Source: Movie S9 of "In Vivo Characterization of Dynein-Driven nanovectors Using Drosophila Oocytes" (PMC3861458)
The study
The authors microinject 100 nm fluorescent polystyrene beads (fluospheres) into living Drosophila oocytes and film how they behave. The beads carry, through a PEG spacer, different short peptides chosen as candidate binders of LC8, a light chain of the dynein motor complex; beads with PEG only are the control.

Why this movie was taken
It is part of the fast, high-resolution imaging used to follow single beads. The beads here carry a peptide from the protein BS69. The related figure uses an nls-GFP oocyte; the movie caption does not give the genotype. Imaging is near the oocyte nucleus, starting about 5 min after injection, at 2 images/s for about 1 min; a clock in seconds is printed. The bright spots at left are the fluorescent beads. The right panel appears to be the same view with inverted contrast (beads dark); this is not stated. Coloured lines at left are tracks of selected beads. No scale bar is visible, and the orientation of the oocyte in this view is not labelled.

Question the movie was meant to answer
How do individual beads carrying this peptide behave in the oocyte cytoplasm over one minute?

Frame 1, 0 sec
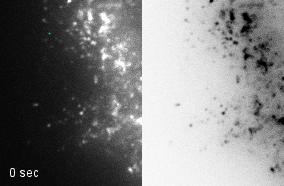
A living Drosophila oocyte has received 100 nm beads displaying a BS69 peptide, chosen to capture LC8 from the cytoplasm. In the oocyte, dynein walks toward microtubule minus ends and, from other work, helps deliver mRNAs toward the anterior and the nucleus, while kinesin-1 pulls the opposite way and drives cytoplasmic flow. LC8 is a small dimer that binds short peptides, but the grooves it uses for them also hold dynein's intermediate chain, so one LC8 may be unable to hold both [PMC3995210]. Peptide-bound LC8 might therefore link a bead to the motor, or might occupy the site without recruiting any. Motor-driven beads should make directed runs, passive ones should jiggle or be trapped in the crowded cytoplasm, and flow should carry neighbours together.

About five minutes after injection, the beads are unevenly dispersed: bright, irregular clusters lie within a hazy, bead-rich zone, probably near the injected bolus, and fainter separate spots thin out toward darker territory. The outermost spots form a single smooth row with none detectable past it, so they may rest on a boundary such as the oocyte cortex or the nuclear envelope; that is a guess, since no membrane is labelled. The haze is probably out-of-focus beads. The sparse spots are the best candidates for single beads, and one is already marked for tracking. One frame cannot show transport, and neither the nucleus nor the microtubules can be identified here.

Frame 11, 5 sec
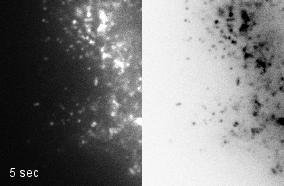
Over these five seconds the oocyte holds most of the bead mass nearly in place while individual beads around it make small moves. The large clusters keep their shape and shift only slightly, as expected if they are aggregated or caught in crowded cytoplasm. Near the sparse edge, one isolated bead advances gradually toward the bead-rich zone while its closest bright neighbour barely moves, so a single uniform current does not explain both. Motor pulling, local flow or constrained diffusion could each produce so short a step.

The tracked bead goes the other way, making a brief, bent step outward that ends by about 3 seconds. Its track is then no longer drawn, but a faint spot stays close to where it ended, so the bead probably paused and did not leave focus. Other spots fade or sharpen, probably because beads move in depth, so some travel is hidden from this plane. No long, fast run is evident among the beads I can follow, but that does not show whether LC8, or dynein, is bound.

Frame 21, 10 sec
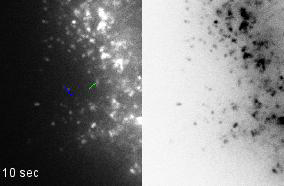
A minority of beads now make directed steps while most of the bead population stays put, which suggests that single beads are sometimes pulled or carried locally. Close to the 9 second mark, one bead leaves the position of an elongated spot at the edge of the bead-rich zone, and its track lengthens almost straight toward sparser cytoplasm within about a second. The elongated spot fades but a weak remnant stays, so it may have held two neighbouring beads, one of which departed.

A second, fainter bead takes a shorter, less regular path over about three seconds. The large clusters and the isolated beads farther out barely shift, so flow sweeping the whole field is unlikely, though a local current is not excluded.

The straight step would fit brief motor transport along a microtubule, but unseen polarity leaves dynein and kinesin both possible, and one short step could also be chance. LC8 binding remains untested here.

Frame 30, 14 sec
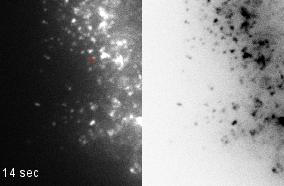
The oocyte now shows a lull in directed bead movement: the steps seen near 9 seconds are not followed by sustained runs. The fainter bead that took the irregular path stays almost where its track ended and remains visible through 14 seconds, so it has paused or been caught rather than kept travelling. The bead that made the straight step cannot be found at the end of its track, probably because it left focus, so its run length is unknown. The spot it left behind persists, which fits the idea that a neighbour stayed.

Several separate beads creep a short way in roughly the same direction while large clusters barely move, so a weak local drift may be adding to their motion. Two spots at the edge of the bead-rich zone brighten nearly in place, probably by coming into focus. Tracking of a bead beside them has just begun, too recently to show direction.

Brief movement between pauses could reflect few or short-lived motor attachments, but constrained diffusion remains possible.

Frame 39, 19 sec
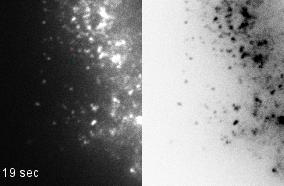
A second bead probably makes a directed step from the edge of the bead-rich zone into sparser cytoplasm. Its drawn track lengthens between 14 and 16 seconds along a slightly bent path, but the bead itself is barely above the background, so this step is less certain than the one at 9 seconds. The two bright spots just beside it barely shift, and a current carrying that whole patch is therefore unlikely. The move goes roughly the same way as the 9 second step, which would fit brief motor pulling along similarly aligned microtubules, although two chosen tracks are weak evidence for a shared direction. The bead cannot be identified at the track's end by 17 seconds, so its full run is unknown.

Farther out, a separate bead appears by 17 seconds and then stays nearly still, probably after rising into focus. Other isolated beads creep one way while parts of the upper clusters shift slightly the other, so the weak drift I suggested earlier is not uniform.

Tracking of another bead has just begun. Short, infrequent steps remain compatible with transient motor attachment, but do not identify the motor or show LC8 binding.

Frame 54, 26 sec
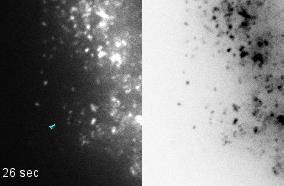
The oocyte moves one bead abruptly at the start of this interval. The bead whose tracking had just begun at 19 seconds sits still until about 19.5 seconds, then darts outward along a straight path for 1 to 1.5 seconds, at least as far as the 9 second bead went, while its neighbours stay put. Such a sudden start from rest fits a brief motor pull better than diffusion. It then fades or merges with a faint spot already there, so where it stopped is unknown.

A second bead, in the sparse cytoplasm, steps outward between about 22 and 23.5 seconds, against the slow inward creep it had shown since the start. Within half a second it springs about halfway back, and then it stays confined through 26 seconds. Its nearest isolated neighbour hardly moves, so a shared current is a poor explanation. A step followed by recoil would fit a motor pulling against an elastic mesh or tether and then letting go, though diffusion within a mesh is also possible.

At the edge of the upper clusters, one spot brightens by 23 seconds nearly in place, while a bright spot near the lower margin fades and breaks up, probably through shifts in depth. The large clusters change little. Directed steps remain occasional, and neither dynein nor LC8 engagement is shown.

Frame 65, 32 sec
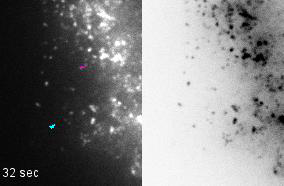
The oocyte holds most beads locally, but one begins a small step at the end of the interval. The bead that stepped outward and sprang partly back at 22 to 24 seconds spends the next six or so seconds retracing the same small patch: its track fills in without lengthening. That favours caging in a cytoplasmic mesh or a tether over continued transport, though neither can be told from a stalled motor attachment.

Around 31 seconds a faint bead just below the upper clusters, at rest until then, starts to move toward sparser cytoplasm, its short track extending by 32 seconds. The bright single bead nearby creeps slowly the other way, toward the clusters, so one shared current does not explain both. Its heading resembles the earlier directed steps, which would fit brief motor pulling, but the step is still too short to separate from diffusion.

Upper and lower bead groups shift slightly in opposite senses, again suggesting only weak, uneven drift. LC8 and dynein engagement remain unproven.

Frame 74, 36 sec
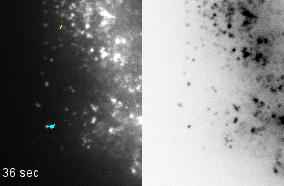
The oocyte now moves a single bead over a clearly directed path while its neighbours stay put. The faint bead that set off at 31 seconds keeps heading toward sparser cytoplasm until about 35 seconds along a shallowly bent path without reversal. It roughly doubles its speed after the first second and holds that speed for about two and a half seconds before it fades. Persistence at a steady speed favours motor pulling over the diffusion I left open at 32 seconds, and the slow start could reflect crowding or a load being taken up. By 36 seconds the track is gone and I cannot find the bead, which probably left focus.

The bead that had retraced one patch since about 24 seconds also moves off, stepping outward between about 34.5 and 36 seconds while nearby isolated beads hardly shift. Its confinement was therefore temporary, arguing against a permanent tether; escape from a mesh or renewed motor attachment would both fit.

The large clusters change little, and a newly tracked bead near the upper group has barely moved. The shared outward heading is suggestive, but neither motor identity nor LC8 binding is shown.

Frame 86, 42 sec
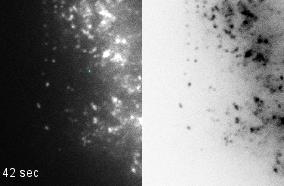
The oocyte moves another single bead outward against a weak drift, which strengthens the case for local motor pulling. The bead by the upper group, newly tracked at 36 seconds, runs toward sparser cytoplasm until about 39 seconds. Its path bends early and then straightens, and in its second half it advances less each second without reversing. Isolated beads and clusters nearby instead creep slightly the other way, so that drift cannot have carried it. The bead stays faintly visible where its track ends, in line with the row of nearly still beads at the far margin, through 42 seconds. It has therefore stopped and not simply left focus; it may have met a boundary or been captured there, or lost its motor.

A second faint bead takes a shorter, nearly straight outward step from 39 to 41 seconds, ending near another faint spot; diffusion remains possible for so short a move.

The bead that escaped confinement at 34 seconds stops by about 37 seconds and then creeps slightly back toward the bead-rich zone through 42. Repeated outward headings suggest aligned microtubules, but without their polarity dynein cannot be distinguished from kinesin, and LC8 binding remains unshown.

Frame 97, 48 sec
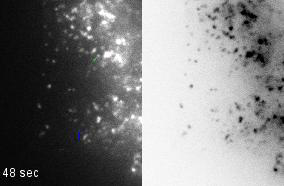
The oocyte moves beads only short distances here, and not all of them outward, which weakens my earlier case for a single shared heading along aligned microtubules. A faint bead below the upper clusters steps along the edge of the bead-rich zone from 42 to about 45 seconds. Its track then gains only a small sideways kink through 47 seconds. That fits diffusion within a cytoplasmic mesh, though a brief motor pull followed by release is also possible.

Beside the lower group, a bead makes a quick, nearly straight step between about 46 and 47.5 seconds, also along the edge, and then holds still in view. Another track has just begun by the upper clusters, but it is too short to interpret. From about 46 seconds a faint bead appears beside the one that escaped confinement, probably by coming into focus.

Several separate beads continue to creep toward the bead-rich zone, those in the lower group farther than the upper clusters. Two large upper clusters have also been drawing closer together since about 36 seconds, so the bead mass is slowly rearranging. Weak, uneven flow could explain the creep, but not the two steps across it. The motor responsible, if any, and LC8 binding remain unknown.

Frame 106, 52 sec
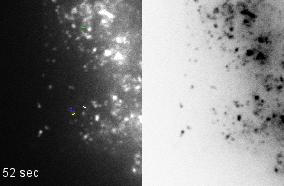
The oocyte carries another single bead outward while its surroundings hold still, and this time the bead stays in plain view where its run ends. The bead by the upper clusters, whose track had just begun at 48 seconds, first moves along their edge, then turns near 49 to 50 seconds and heads almost straight toward sparser cytoplasm until about 51.5. The adjacent large clusters barely shift, and the bright single bead above it does not travel with it, so local drift is a poor explanation. A persistent run after a turn fits motor pulling, perhaps with a switch between microtubules. The bead remains bright at the track's end, so its run stopped there without a loss of focus.

Near the far margin, the bead that had come into view at about 46 seconds brightens into an elongated, probably double, spot beside a dimmer neighbour.

The heading partly restores the outward bias I weakened at 48 seconds, though the tracked beads are selected. Three newly tracked beads near the lower group and one track in the upper group have only begun. Microtubule polarity is unseen, so dynein and kinesin both remain possible, and LC8 binding is not shown.

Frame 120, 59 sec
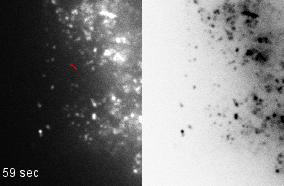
The oocyte moves beads both ways in these last seconds. The bead that had run outward until 51.5 seconds turns round by 52 and travels most of the way back toward the upper clusters, mainly by 56 seconds, at about half its outward speed and in full view. The clusters beside it barely shift, so drift is a poor explanation. Reversal fits opposing motors, a switch between microtubules, or elastic recoil after release.

Beside the lower group, four tracked beads advance outward by about 56 seconds and then hold still in view; one makes a nearly straight run, the others go less far. The bright bead next to them shifts outward too, opposite to the creep I described at 48 seconds, but only about a sixth as far as the longest run and a third as far as the shortest. A local current therefore probably helps without explaining the longest run.

A long track is also drawn outward through the upper group, but I cannot see a bead following it, so it is weak evidence. Another bead moves straight outward from about 57 seconds to the end. Near the far margin, the elongated spot suddenly about doubles in brightness near 53 seconds without moving, through focus or the arrival of another bead.

Most beads stay put, which fits intermittent, sometimes reversing transport. The movie does not show whether dynein, kinesin or LC8 is involved; that needs PEG-only beads and motor disruption.

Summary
The oocyte's crowded cytoplasm holds most BS69-peptide beads nearly in place for the whole minute, while a few single beads make short, directed steps. The peptide was chosen as a candidate LC8 binder; LC8 might link beads to dynein or merely coat them. The large clusters only creep and slowly change outline, and two of them draw closer together from about 36 to 48 seconds; they are probably aggregates or caught in a mesh. Single beads step toward sparser cytoplasm near 9 seconds, in a dart at 19.5–21 seconds, at 31–35 and 36–39 seconds, and at 49–51.5 seconds after a turn. This last bead then reverses and travels most of the way back by about 56 seconds. Another bead steps outward at 22–23.5 seconds, springs about halfway back, stays confined until about 34, steps outward again and stops. Some steps follow the edge of the bead-rich zone. Several beads advance together up to 56 seconds, where local flow probably helps. Weak, uneven drift shifts many beads slightly, and some vanish, probably leaving focus. Intermittent motor pulling explains the clearest runs best, but no motor is seen.

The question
The movie answers partly. Over one minute, single beads are mostly still or locally confined, with occasional directed runs lasting about one to five seconds. The clearest are at 19.5–21, 31–35, 36–39 and 49–51.5 seconds, because each bead can be followed while its neighbours stay put or creep the other way. Tracks drawn at 14–16 seconds and through the upper group at 53–56 seconds are weak, since their beads are barely visible or not visible. The runs fit transient motor attachment, but focus losses truncate some paths, and no scale bar gives speeds. The movie cannot identify dynein or kinesin, show LC8 binding, or show that the peptide matters. That needs PEG-only beads filmed at the same speed, and motor inhibition; the study's PEG-only movie, at one image every five minutes, is too slow to compare.

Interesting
1. Fast, straight moves head mostly outward. Among all spots I could follow outside the densest zone, drawn track or not, ten of twelve such moves went that way, three of them in the patch that moved together. One run ends at a smooth row of nearly still beads beyond which none is detected. Microtubules may be locally aligned toward a boundary, or beads may simply have more room there. Confidence is moderate for the bias, low for the cause. Other oocyte cargoes, such as oskar mRNA particles, move in all directions with only a weak bias [PMC2585615]. Test with labelled microtubules, EB1 comets for polarity, and a membrane or nuclear marker.

2. Beads can go back. One reverses most of its run, and another recoils about halfway after a step and stays confined for about ten seconds before stepping again. Opposing motors, a switch between microtubules, or an elastic mesh or tether could do this. I am confident of the pattern for these two beads, not of its cause. Test with faster three-dimensional tracking, actin or microtubule disruption, and dynein or kinesin inhibition.

3. Large clusters only creep while single beads beside them run. Clusters may be too big for the mesh, stuck to structures, or pulled by opposing motors. The contrast is clear, though clusters may hide internal exchange. Another movie from the study shows BS69 beads as aggregates at the nuclear envelope 45 minutes after injection, so clusters may later matter there; this movie does not show it. Test with beads of several sizes and peptide densities, against PEG-only beads.

